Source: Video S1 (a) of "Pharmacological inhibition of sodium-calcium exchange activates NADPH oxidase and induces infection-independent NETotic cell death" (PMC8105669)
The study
The authors treat neutrophils isolated from healthy human blood with amiloride analogs, without any infectious stimulus, and test what these drugs do to intracellular ions, reactive oxygen species and the release of neutrophil extracellular traps.

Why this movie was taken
To follow intracellular calcium in living neutrophils after adding the amiloride analog EIPA (75 µM final, added at time 0). Cells were loaded with the calcium indicator Fura Red AM (red; brighter when calcium is lower, dimmer when it is higher) and the sodium indicator CoroNa Green AM, which is not visible in the frames seen and is apparently shown in a companion file. Nuclei are blue (Hoechst 33342). Single panel; one image every 20 s; printed clock in min:s, 00:00 to 08:40. Scale bar 10 µm.

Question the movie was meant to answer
Does intracellular calcium change in neutrophils after the drug is added, and if so when, in which direction and in which cells?

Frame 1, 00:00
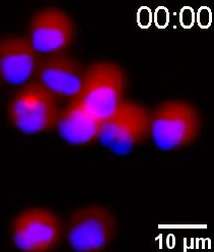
These are human blood neutrophils, short-lived phagocytes with a lobed nucleus and granule-packed cytoplasm. At rest, in neutrophils generally, pumps hold cytosolic calcium near 100 nM, far below the level outside. Receptor signalling empties internal stores and then opens store-operated channels in the plasma membrane, and the calcium rise helps drive adhesion, degranulation, the oxidative burst and some forms of NET release. EIPA blocks Na⁺/H⁺ exchangers, which export acid in return for sodium. The drug could therefore disturb pH and sodium, and calcium indirectly; the test is whether calcium shifts without any microbe present. Fura Red should dim if it rises.

At time 0, about ten neutrophils lie here, eight of them clustered. They retain Fura Red, so their membranes are probably intact, and their Hoechst-stained nuclei are compact, one clearly bilobed, with no spread chromatin to suggest NETs. Fura Red differs between cells, strongest in two touching cells at the cluster's centre and weak in several others, but without a ratio this may reflect dye loading as much as calcium, so each cell must serve as its own baseline. One cell has a bright spot over its nucleus, possibly dye trapped in an organelle. The dye's consistent offset to one side of the nuclei suggests channel misalignment, not cell polarity.

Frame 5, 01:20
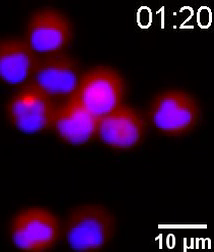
The neutrophils show no clear, shared calcium rise in the first 80 seconds. Total Fura Red falls by about a tenth, but unevenly: it weakens by around 15% in the topmost cell and the isolated cell beside the cluster, barely changes in the two lower cells, and over the upper central nucleus ends brighter. The weaker signal could be a small calcium rise, but bleaching, focus or cell movement could also cause it. A large release from stores should have dimmed each responding cell more sharply. The outermost cluster cell instead brightens by roughly half for a single frame at 00:20 while shifting about 1 µm, then returns; a brief calcium dip is possible, but a cell bobbing through focus is likelier.

The clearer change is mechanical. By 00:20 the bilobed nucleus sits within its cell's dye and looks broad and oval, while the isolated cell's nucleus shows a notched outline and keeps shifting. These round cells are probably loosely attached and rolling, perhaps disturbed by drug addition, and so showing different faces of their lobed nuclei. Because the dye offset shrank in these cells but persists in others, channel misalignment alone cannot explain it; movement between exposures probably contributed. All nuclei remain compact.

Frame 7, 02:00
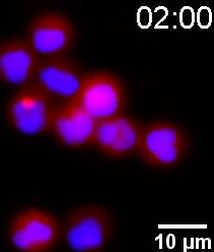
The neutrophils still show no shared calcium rise two minutes after drug addition. Fura Red stays close to its earlier level in the topmost and two lower cells, and remains strong over the upper central cell's nucleus. The isolated cell's cytoplasm looks somewhat fainter, but it is moving and turning, so a small calcium rise cannot be separated from a change in focus.

That cell now clearly travels, covering about 6 µm in 40 seconds, while most others barely shift. At 01:40 one nuclear lobe is drawn out behind and the dye-filled cytoplasm lies ahead; by 02:00 the nucleus is compact again. The speed is within the range of crawling neutrophils, whose flexible lobes deform easily, so my rolling explanation may be incomplete, although drift remains possible without a visible leading edge. Its dye offset follows the travel, supporting movement between exposures. In its cluster neighbour, the nuclear lobes now flank a dye-rich gap, more consistent with turning or lobe rearrangement than with NET release.

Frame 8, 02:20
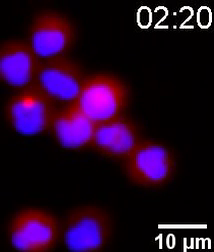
The neutrophils begin a shared response at 02:20, and it is modest rather than abrupt. In one 20 s step Fura Red falls by roughly 5–14% over most nuclei, including those of the two lower cells, which barely move; the upper central cell's peak falls least, by about 3%. At the same time the Hoechst-stained area grows by some 7–11% in eight of ten cells. A small calcium rise in many cells would dim the dye this way. Dye loss or quenching by the drug could too, and a focus shift is possible if the change reverses. A broader, brighter nucleus could mean chromatin starting to loosen or simply more Hoechst binding.

The isolated cell has sped up, moving about 4 µm in 20 seconds while the cluster shifts only around 0.5–0.8 µm and the lower cells hardly at all. Bulk drift is therefore a poor explanation, and at roughly 12 µm/min crawling is now more likely, although a loose cell could still roll. It swings around its neighbour at a nearly constant spacing of 9 µm, so the two may be touching. Dye again extends ahead of its compact nucleus, fitting either cytoplasm pushed forward or movement between exposures.

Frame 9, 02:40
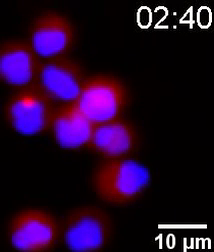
The shared dimming continues as the isolated neutrophil moves on around its neighbour. Fura Red loses roughly another 3–9% over most nuclei within 20 seconds, bringing the whole group to about four fifths of its starting signal, and the travelling cell fades about 6% along with the others. Nuclei go on broadening, by up to about a tenth in this step. Because still and moving cells change together, displacement alone is a poor explanation; a slow calcium rise, dye loss or quenching remain possible, and a focus drift is not yet excluded.

The travelling nucleus covers about 5 µm in 20 seconds, roughly 15 µm/min, while the centre-to-centre spacing stays near 9 µm. That steady spacing fits a cell crawling or rolling along its neighbour's surface, probably held by adhesion, though no leading edge is resolved. Fura Red now lies well ahead of the nucleus, and the rear nuclear lobe lacks overlapping dye. So complete a separation most likely reflects travel between the two exposures, not a nucleus leaving the cell.

In the neighbour, dye now overlaps one half of the nucleus and Hoechst is weaker there, suggesting that lobe has turned or left focus; chromatin release is unlikely.

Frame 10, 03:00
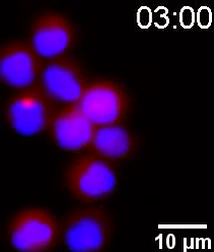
The neutrophils' shared response has now lasted a full minute: since 02:00 total Fura Red has fallen by about 15%, to roughly three quarters of its starting level, and most nuclei have broadened by about a fifth to a third. The lower elongated nucleus loses much of its waist and the oval nucleus widens. Cell outlines in Fura Red stay about the same size in the well-separated cells, so dye dilution by whole-cell swelling is unlikely. Persistent, spreading dimming supports a modest calcium rise, though leakage or quenching of the dye would look alike. Loss of lobes with chromatin expansion marks the second phase of NET formation in PMA-treated neutrophils (PMC6138659); here stronger Hoechst staining could contribute.

The travelling neutrophil keeps swinging around its cluster neighbour, its nucleus covering about 7 µm in 20 seconds (roughly 21 µm/min) with spacing still 8 to 9 µm. That pace is at the fast end for crawling neutrophils, and with no leading edge resolved, a loosely tethered cell pivoting on its neighbour is now about as plausible. Fura Red overlaps most of its compact, lobed nucleus again, confirming that the nucleus never left the cell. In the lower central cell, the dye-rich notch has closed, leaving a rounder nucleus.

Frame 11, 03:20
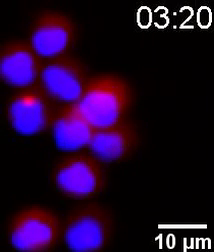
The travelling neutrophil has slowed and is probably passing from one neighbour to the next. Its nucleus covers about 4 µm in 20 seconds (roughly 13 µm/min) and now lies about 9 µm from both the first neighbour and the lower central cell, as if it sits against both. Fura Red surrounds its nucleus again, with the slight excess now behind rather than ahead, which fits little movement between the two exposures.

The cells it passes respond mechanically. The first neighbour's nucleus shifts just over 1 µm toward it and the central pair's nuclei shift less, while their dye lies toward the opposite side; the outer cells barely move. Adhesive tugging is plausible, though the cells could simply be resettling.

The shared dimming continues but is easing: total Fura Red drops only about another 2%, and nuclei enlarge more slowly. The upper central cell's rim looks strong again because dye and nucleus are displaced, but the cell's peak signal is still slipping, so its dimming has not reversed. Patchy dye loss over the lower central nucleus follows its displacement. A bleaching rate that simply tracked exposure would not speed up for a minute and then slow.

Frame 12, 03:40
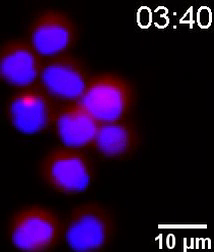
The travelling neutrophil has slowed sharply and has parted from its first neighbour while staying close to the lower central cell. Its nucleus covers only about 1.5 µm in 20 seconds (roughly 5 µm/min); spacing to the first neighbour widens from 9 to about 11 µm, but to the lower central cell it stays near 9 µm. Fura Red lies mostly on the leading side, while one nuclear corner with little dye trails behind.

The first neighbour and central pair move together by about 1.5–1.7 µm, reversing their earlier shift toward the traveller, while the outer cells move at most 0.5 µm. This recoil strengthens the case for adhesive tugging followed by release, though active repositioning is possible.

Fura Red overlaps more of these three nuclei again, and the patchy loss in the lower central cell partly recovers, so much of it was displacement. The shared fade has nearly levelled off at about 70% of the starting signal, without rebounding. Nuclei also stay enlarged, by roughly a third in several cells, with smoother outlines but no chromatin outside the cells. A change that persists rather than reverses makes a passing focus shift less likely.

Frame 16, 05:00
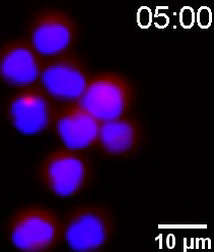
The travelling neutrophil has essentially stopped crawling or pivoting but is still turning or reshaping. Its nucleus moves only about 1 µm net over 80 s and stays near 9 µm from the lower central cell, so it may be resting against it. Its nucleus goes from angular to elongated and notched, then tapered, as Fura Red gathers on one flank and then the other. Flexible lobes rearranging, or the cell rotating in place, would explain this without chromatin release.

The first neighbour wobbles, ending about 1 µm farther out and some 13 µm from the traveller. It moves after they parted, so continued pulling by the traveller is unlikely; it is probably loosely held and resettling.

The calcium signal has reached a plateau. Fura Red slips only about 2–3% over these 80 s, leaving the group near 70% of its starting level, after losing far more in the minute from 02:00. A slow-building rise that is then held would fit; so would dye that was partly lost or quenched. Nuclei keep broadening more slowly. No cell shows an abrupt loss of signal, so a large, sustained calcium rise is unlikely so far, although brief transients between exposures could escape this single-channel readout.

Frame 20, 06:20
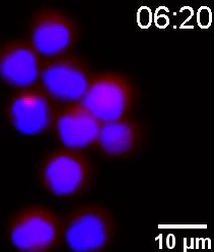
The neutrophils have settled into a quiet phase, with calcium signal and position both nearly steady. Fura Red keeps its ranking between cells, strongest in the upper central one, and drifts down only about 2% in 80 s. It does not recover the roughly 30% already lost, so whatever dimmed it is sustained or irreversible; a modest lasting calcium rise and lost dye cannot be told apart here.

The former traveller does not resume movement: its nucleus shifts only about half a micrometre and stays just under 10 µm from the lower central cell. Its tapered nucleus becomes compact and rounded by 05:40 and remains so, while Fura Red switches flanks and then surrounds it more evenly. Its lobes may have turned end-on or drawn together. But its stained area is now about a third larger than at the start, and other nuclei are also broader, the oval one by around 70%, so chromatin loosening is a real possibility, with brighter Hoechst staining contributing. No chromatin has spread beyond the cells.

In the lower central cell, the dye-rich nuclear notch has reopened, supporting slow turning or lobe rearrangement. The first neighbour has stopped drifting outward.

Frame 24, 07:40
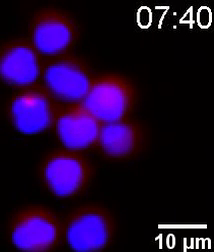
The neutrophils remain quiet, with no new calcium step almost eight minutes after drug addition. Fura Red keeps its distribution and ranking between cells, and the total is almost flat at about two thirds of its starting level. It looks slightly weaker over the upper central nucleus at the end, but the change is a few per cent and its rim stays bright. Continued dye retention also argues against widespread membrane rupture.

The former traveller stays in place, about 10 µm from the lower central cell, but its nucleus again narrows slightly on the side away from the cluster. That change of outline favours turning or flexible lobes for its shape, but its enlarged area does not reverse. The oval-nucleus cell above the central pair shifts by only about half a micrometre, probably passive resettling. The bright Fura Red spot holds its place beside its nucleus, consistent with dye trapped in a compartment, although it has lost its earlier intensity.

Nuclei are now broad and smooth-edged, with stained areas roughly 40–70% above the start in most cells. They stay bounded, with no released chromatin, so any decondensation is still contained within the cells.

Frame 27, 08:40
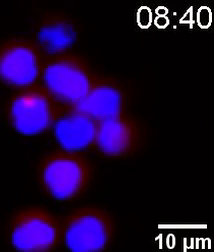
Individual neutrophils now appear to respond one after another, each losing about half or more of its remaining Fura Red within a single 20 s step. The upper central cell, until now the brightest, falls by nearly half by 08:00 and further by 08:20; the topmost loses about two thirds at 08:20, and the lower central cell, still bright then, about as much at 08:40. The others largely keep their signal, including the oval-nucleus cell between the first two, so bleaching or a simple cell-to-cell wave is unlikely.

This fits a large, cell-autonomous calcium rise after a variable delay, coming on top of the modest shared dimming that began after 02:00, possibly entry following sodium or pH disturbance. Membrane rupture with dye leakage could look the same, or follow the rise.

Nuclear changes come afterwards. At 08:20 the upper central nucleus turns angular as it and its touching neighbours shift by up to about 1 µm, and the topmost nucleus, smooth and compact at 08:20, is faint, smaller and ragged at 08:40. That could be nuclear breakdown, loss of chromatin or stain through a failed membrane, or loss of focus, though the other nuclei stay as sharp. No NETs are visible.

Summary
Resting neutrophils keep cytosolic calcium low with pumps. Drug-induced sodium or pH disturbance could let it rise, which Fura Red would report by dimming. These ten cells dim in two stages. First comes a shared, gradual fade: total signal falls about 13% by 02:00, then from 87% to 71% of its start between 02:00 and 03:40, and levels off near 67% by 07:40. In the same period, from 02:20, Hoechst-stained nuclei broaden in eight or nine cells, reaching roughly 35–70% more area by 07:40, while well-separated cells do not visibly swell.

Meanwhile one neutrophil swings around its neighbour and comes to rest beside the lower cell of the central pair (about 01:20–03:40), probably crawling or pivoting while tethered.

Late on, three cells each lose about half or more of their remaining signal in a single step: the upper central cell by 08:00, the topmost at 08:20 and the lower central at 08:40. The topmost nucleus then becomes faint and ragged. No released NETs are visible.

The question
The movie answers partly. Fura Red changes in the direction expected for rising calcium, modestly in nearly all cells, fastest at 02:00–03:40, and abruptly in three of ten from 08:00. The companion recording that is probably the vehicle control loses only about 9% by 07:40, without steps or nuclear broadening, so ordinary bleaching is a poor explanation. The likeliest reading is a modest shared rise, then a large one in individual cells. But dye loss or quenching could produce the slow fade: in the probable MIA recordings both Fura Red and the sodium dye fade while nuclei broaden. Membrane rupture could produce the late steps. A single unratioed wavelength, uncertain drug identity and an ending mid-response prevent firm conclusions about size, duration or cause.

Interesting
1. Nuclei broaden and lose lobes from 02:20, together with the fastest shared dimming and minutes before any abrupt dye loss (compare 02:00, 03:40 and 07:40). In PMA-treated neutrophils, chromatin expands within the cell before NET release (PMC6138659). High confidence in the change, moderate in true expansion, because clipped and brightening Hoechst signal enlarges outlines. Confocal volumes with a preloaded DNA dye and untreated controls would test it.

2. Abrupt dye loss precedes nuclear disruption: the upper central nucleus turns angular after dimming, and the topmost turns ragged 20 s after. Calcium could activate PAD4 or proteases, or the membrane could fail first. Low confidence, with so few cells. Ratiometric calcium imaging with an impermeant DNA dye, with and without external calcium or a PAD4 inhibitor, would separate these.

3. One neutrophil circles its neighbour, whose cluster shifts toward it and then recoils by about 1.6 µm (03:20–03:40). Adhesive tugging is plausible; moderate confidence. β2-integrin blockade with faster brightfield imaging would test it.

